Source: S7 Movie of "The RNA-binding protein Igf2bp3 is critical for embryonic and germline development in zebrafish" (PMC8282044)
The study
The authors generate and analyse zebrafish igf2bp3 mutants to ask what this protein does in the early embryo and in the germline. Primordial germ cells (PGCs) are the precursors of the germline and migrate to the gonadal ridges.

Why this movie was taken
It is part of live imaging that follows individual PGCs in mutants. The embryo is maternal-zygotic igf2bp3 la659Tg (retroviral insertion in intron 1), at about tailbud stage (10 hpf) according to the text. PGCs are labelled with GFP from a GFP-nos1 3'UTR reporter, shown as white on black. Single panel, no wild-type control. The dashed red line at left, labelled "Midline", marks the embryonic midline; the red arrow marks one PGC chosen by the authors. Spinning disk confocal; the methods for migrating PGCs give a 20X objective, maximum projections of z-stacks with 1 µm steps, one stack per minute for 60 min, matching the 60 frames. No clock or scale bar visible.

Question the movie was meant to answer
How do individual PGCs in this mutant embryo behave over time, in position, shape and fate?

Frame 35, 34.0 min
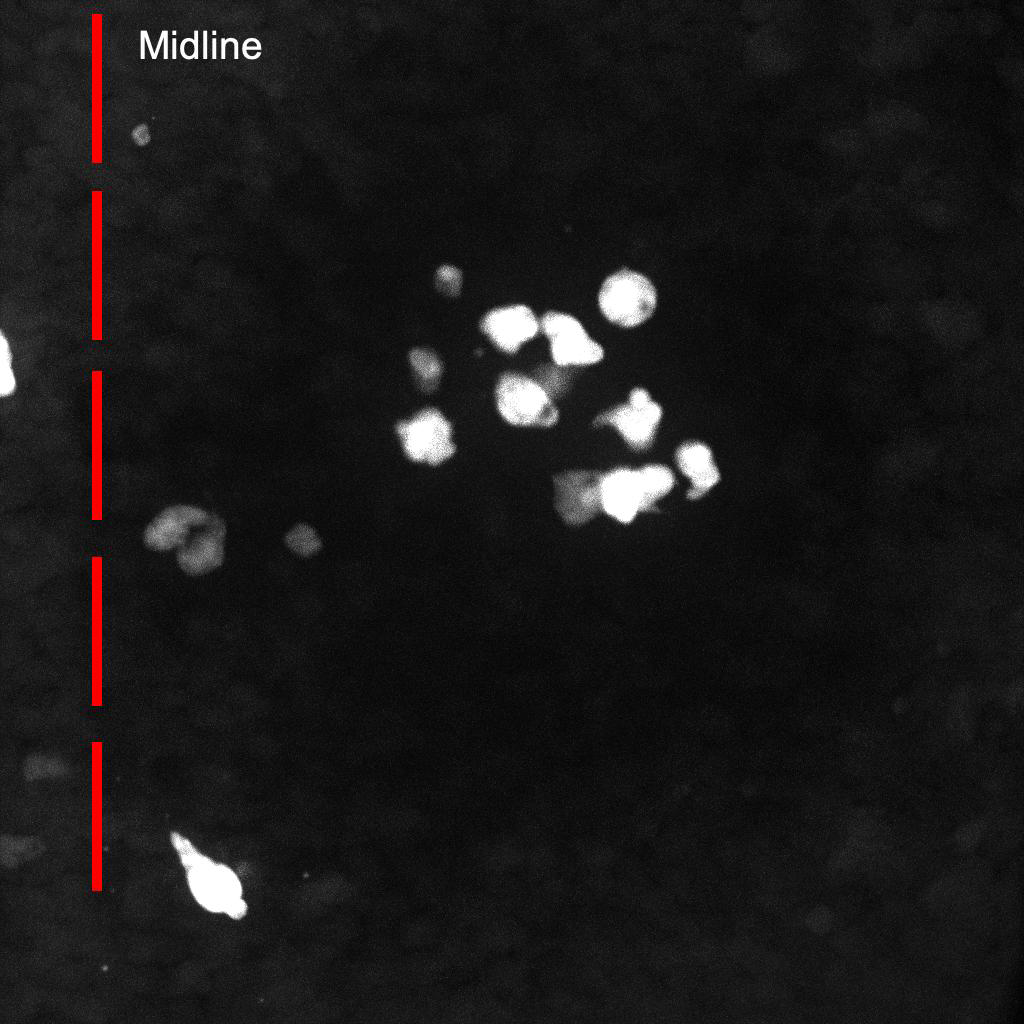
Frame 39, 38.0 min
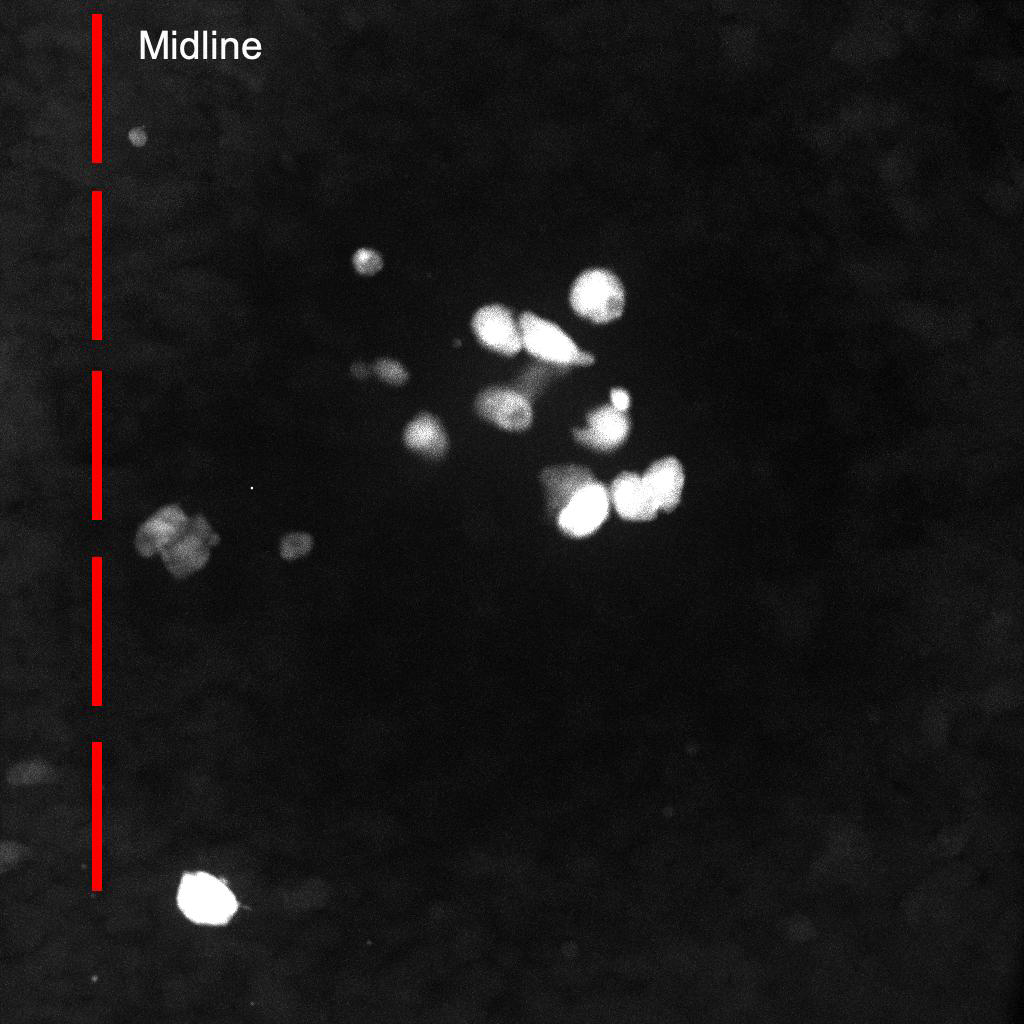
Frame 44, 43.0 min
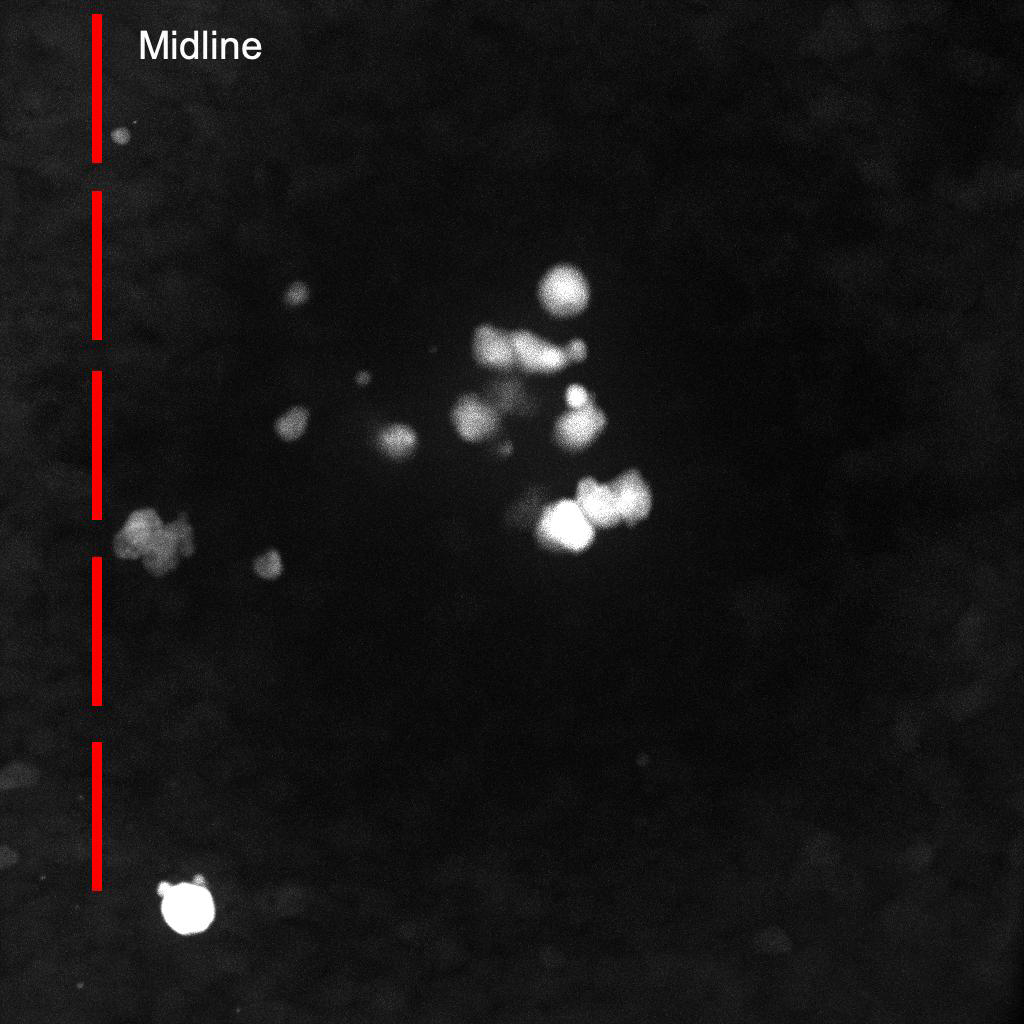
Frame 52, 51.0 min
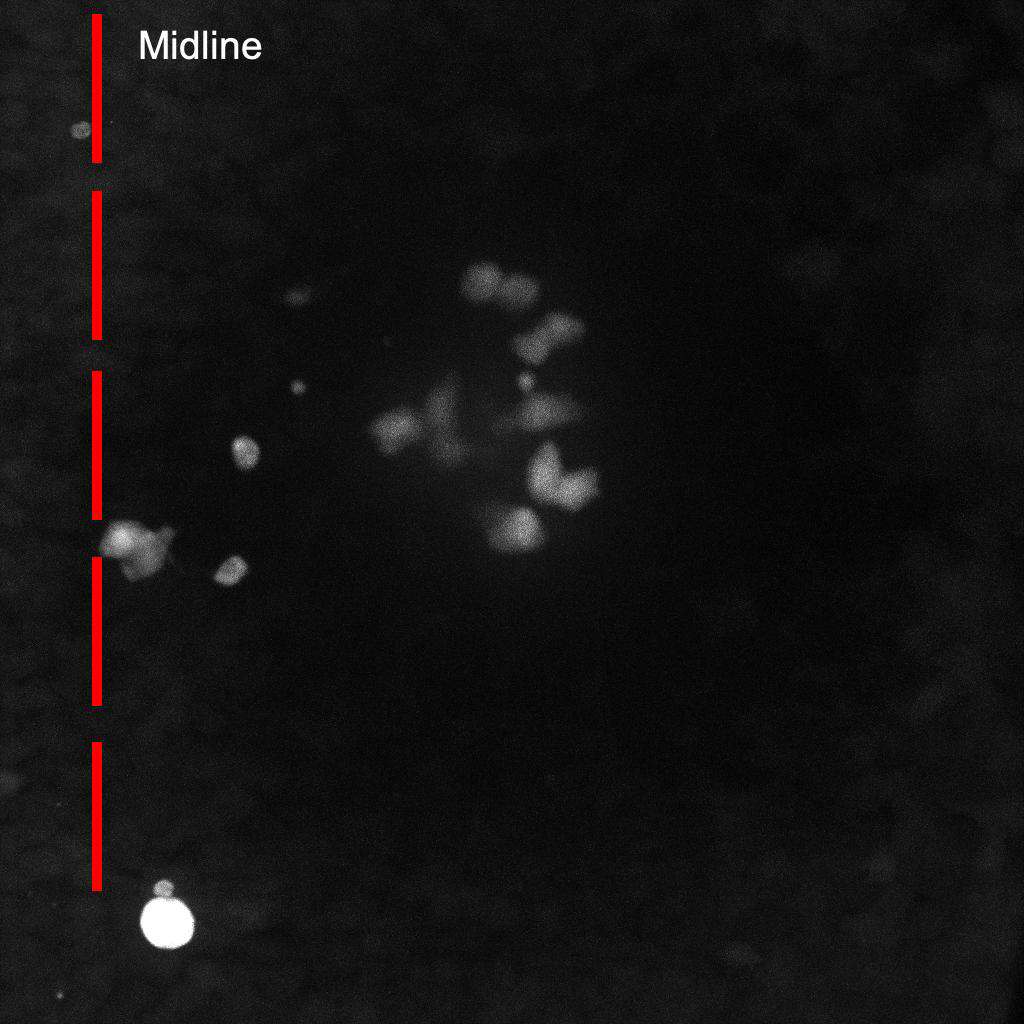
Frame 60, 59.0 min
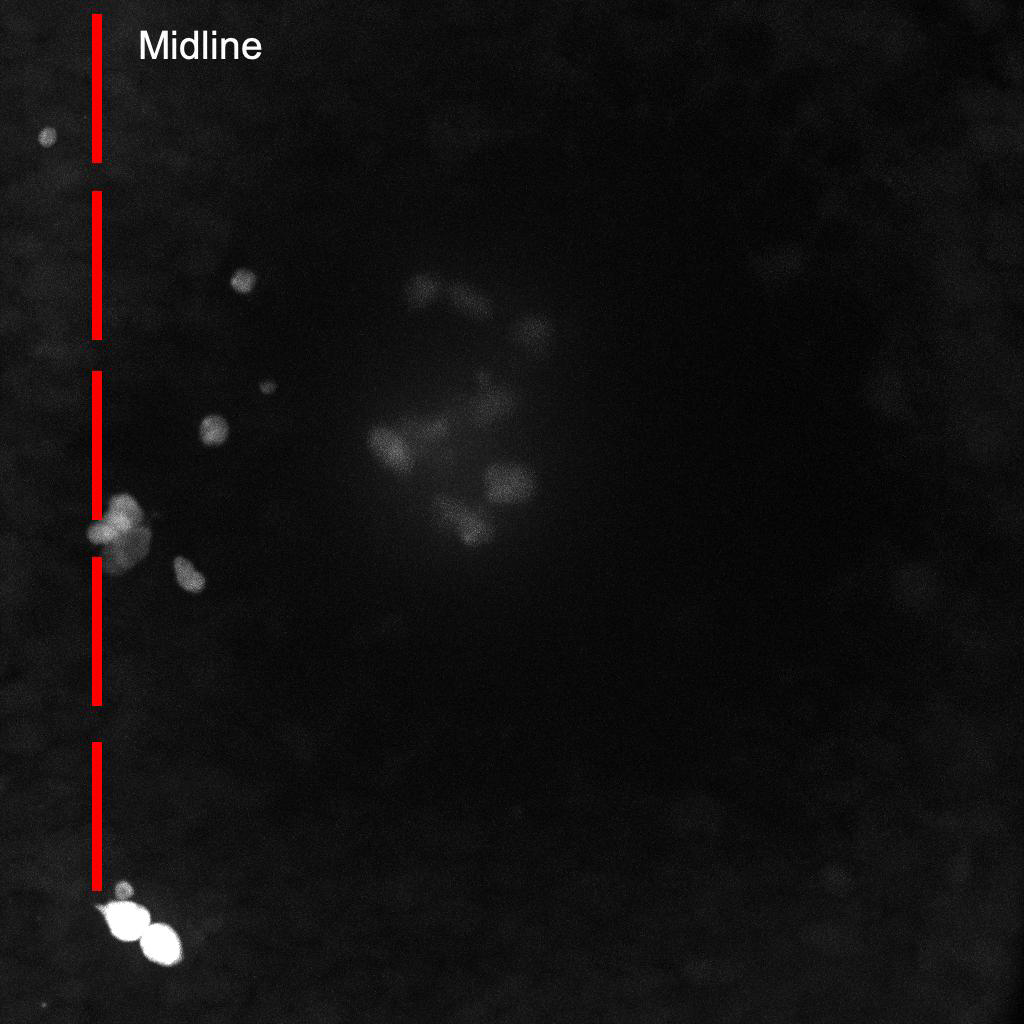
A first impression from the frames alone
Dead-cell remnants and live PGCs end up in different optical layers. Seen: the fragments start inside the group. From about 31 min both main pieces outrun the drift on similar medial courses. By 51-59 min they are compact and sharp, and brighten while the intact PGCs blur and fade together. The old dim bodies near the midline are sharp too, so all the fragment-like bodies share the in-focus zone. Inference: remnants may be sorted out of the germ cell layer into another tissue layer, for example carried by epithelial neighbours. The larger remnant's squeeze through a narrow neck at 38-40 min, leaving a speck behind, could be the moment it crosses a tissue boundary. The sign of the depth change is unknown, and embryo curvature could mimic sorting by medial position.

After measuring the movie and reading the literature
Germ cells fade as embryo leaves focus
Dead-cell pieces stay crisp while a nearby live group fades, most likely because the group sits where the curved embryo drifts out of the imaged depth, though no live cell at the pieces' own position was available to prove it.

The decisive test is missing: no live germ cell lies where the dead-cell pieces lie at the end, and no piece lies within the live group. At 59 min all nine group peaks are 236-356 pixels from the approximate centre of the dark zone, and the three pieces and one old body are at 486-577. Being dead and being elsewhere cannot be separated here.

What is seen is one cell in one embryo. Its two main pieces slip towards the midline at 13-16 pixels per minute for 10-12 minutes, faster than the tissue drift of about 2.5-6.5, then ride with it. The live group fades into haze while the pieces stay crisp. Two of four small bodies brighten, unevenly.

The likeliest cause is the shape of the embryo. A rounded dark area grows from about 8% of the field at 30 min to 56% at 59 min, around the live group. That is expected if a curved cap moves out of a fixed stack of planes. The one live cell that remains in view outside it stays bright and tight-edged throughout, and one small bleb inside the group fades with its neighbours, from 251 to 43. In S8, the only other movie opened with a marked fragmenting cell, live cells stay in focus and no split appears.

Several measurements weaken this. The pieces finish in tissue at grey level 12-13, about the threshold of the dark area, and are still crisp. A second edge measure does not show the leftmost live cell widening late on, and group widths overlap the larger piece; some of the pieces' narrowness is just size. The bleb fades without clearly broadening. The outside live cell is far away and saturated. The smaller piece fades to 39 and returns while the speck beside it hardly changes, so it may have moved in depth by itself.

The speck shed through a narrow neck at 38-40 min is real, one event; a boundary crossing cannot be told from budding.

The paper reports fragmentation, scatter and TUNEL-positive cells, not depth. Fig 7A stops at 40 min for this embryo; Figs 4-6, S6 and S7 do not show it. Epithelial pushing of dead fragments in earlier zebrafish embryos is known (PMC13522565). I score the split as most likely a focus artefact, about 78%, with a real depth difference not excluded. Original z-stacks would decide.

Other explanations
1. Remnants moved to a different tissue depth from the live cells, e.g. by epithelial neighbours: about 15% as a contributor large enough to explain the split. For: 2 of 2 main remnants make a short medial burst; A changes brightness alone; remnants stay crisp in partly darkened tissue. Against: 2 of 4 bodies do not brighten, A and B have different histories, the single outside live cell is equally well seen, and S8 shows no split. Needed tests that cannot be run: depth per object, membrane marker, death marker.
2. Bleaching or reporter decay alone: about 5%. Against: the bottom live cell stays saturated to the end, and the loss is regional. It may add to the fading.
3. Display saturation alone: about 2%. It hides when fading begins and confounds early edge widths, but not the late positional pattern.
4. Neck at frames 39-41 as a boundary crossing: 1 event, seen; cause untestable. Budding or squeezing between any cells looks the same in projection.

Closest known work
PMC13522565 (nearest; passages read): zebrafish blastula-gastrula surface epithelium pushes apoptotic targets with basal arms, moving and dispersing them, and engulfs them. Same: passive movement of dead fragments in the early embryo, the mechanism the first reader suggested. Differs: earlier stage, not PGC remnants, no comparison of remnant and PGC depth. What would be left as new is only a depth split between PGC remnants and live PGCs, which this movie does not establish.
PMC8282044 (source; passages read): same cell, fragmentation and scatter, no depth.
PMC10110502 (passages read): live unguided PGCs occur in ectoderm, mesoderm and endoderm, so live cells need not share a layer.
PMC10337153 (not opened, abstract): sample geometry hinders choosing optical volumes in zebrafish stacks.

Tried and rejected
Automatic tracking lost A and B; replaced by hand-anchored tracks. S at frame 39 is merged with B and was ignored. Texture maps are contaminated near the live group. Edge width depends on size, saturation and definition: checks disagree for L at late frames, so I no longer rest the case on it. I withdrew two earlier statements: that the satellite bleb broadens (it fades into haze), and that position rather than death is shown to decide sharpness (the two are confounded). A check's output was cut off, so its last section, the tissue reference profile, was not seen and is not used; its peak list includes midline marks and tissue, and its background near the live group is raised by halo. No paper on remnant-versus-PGC depth was found.

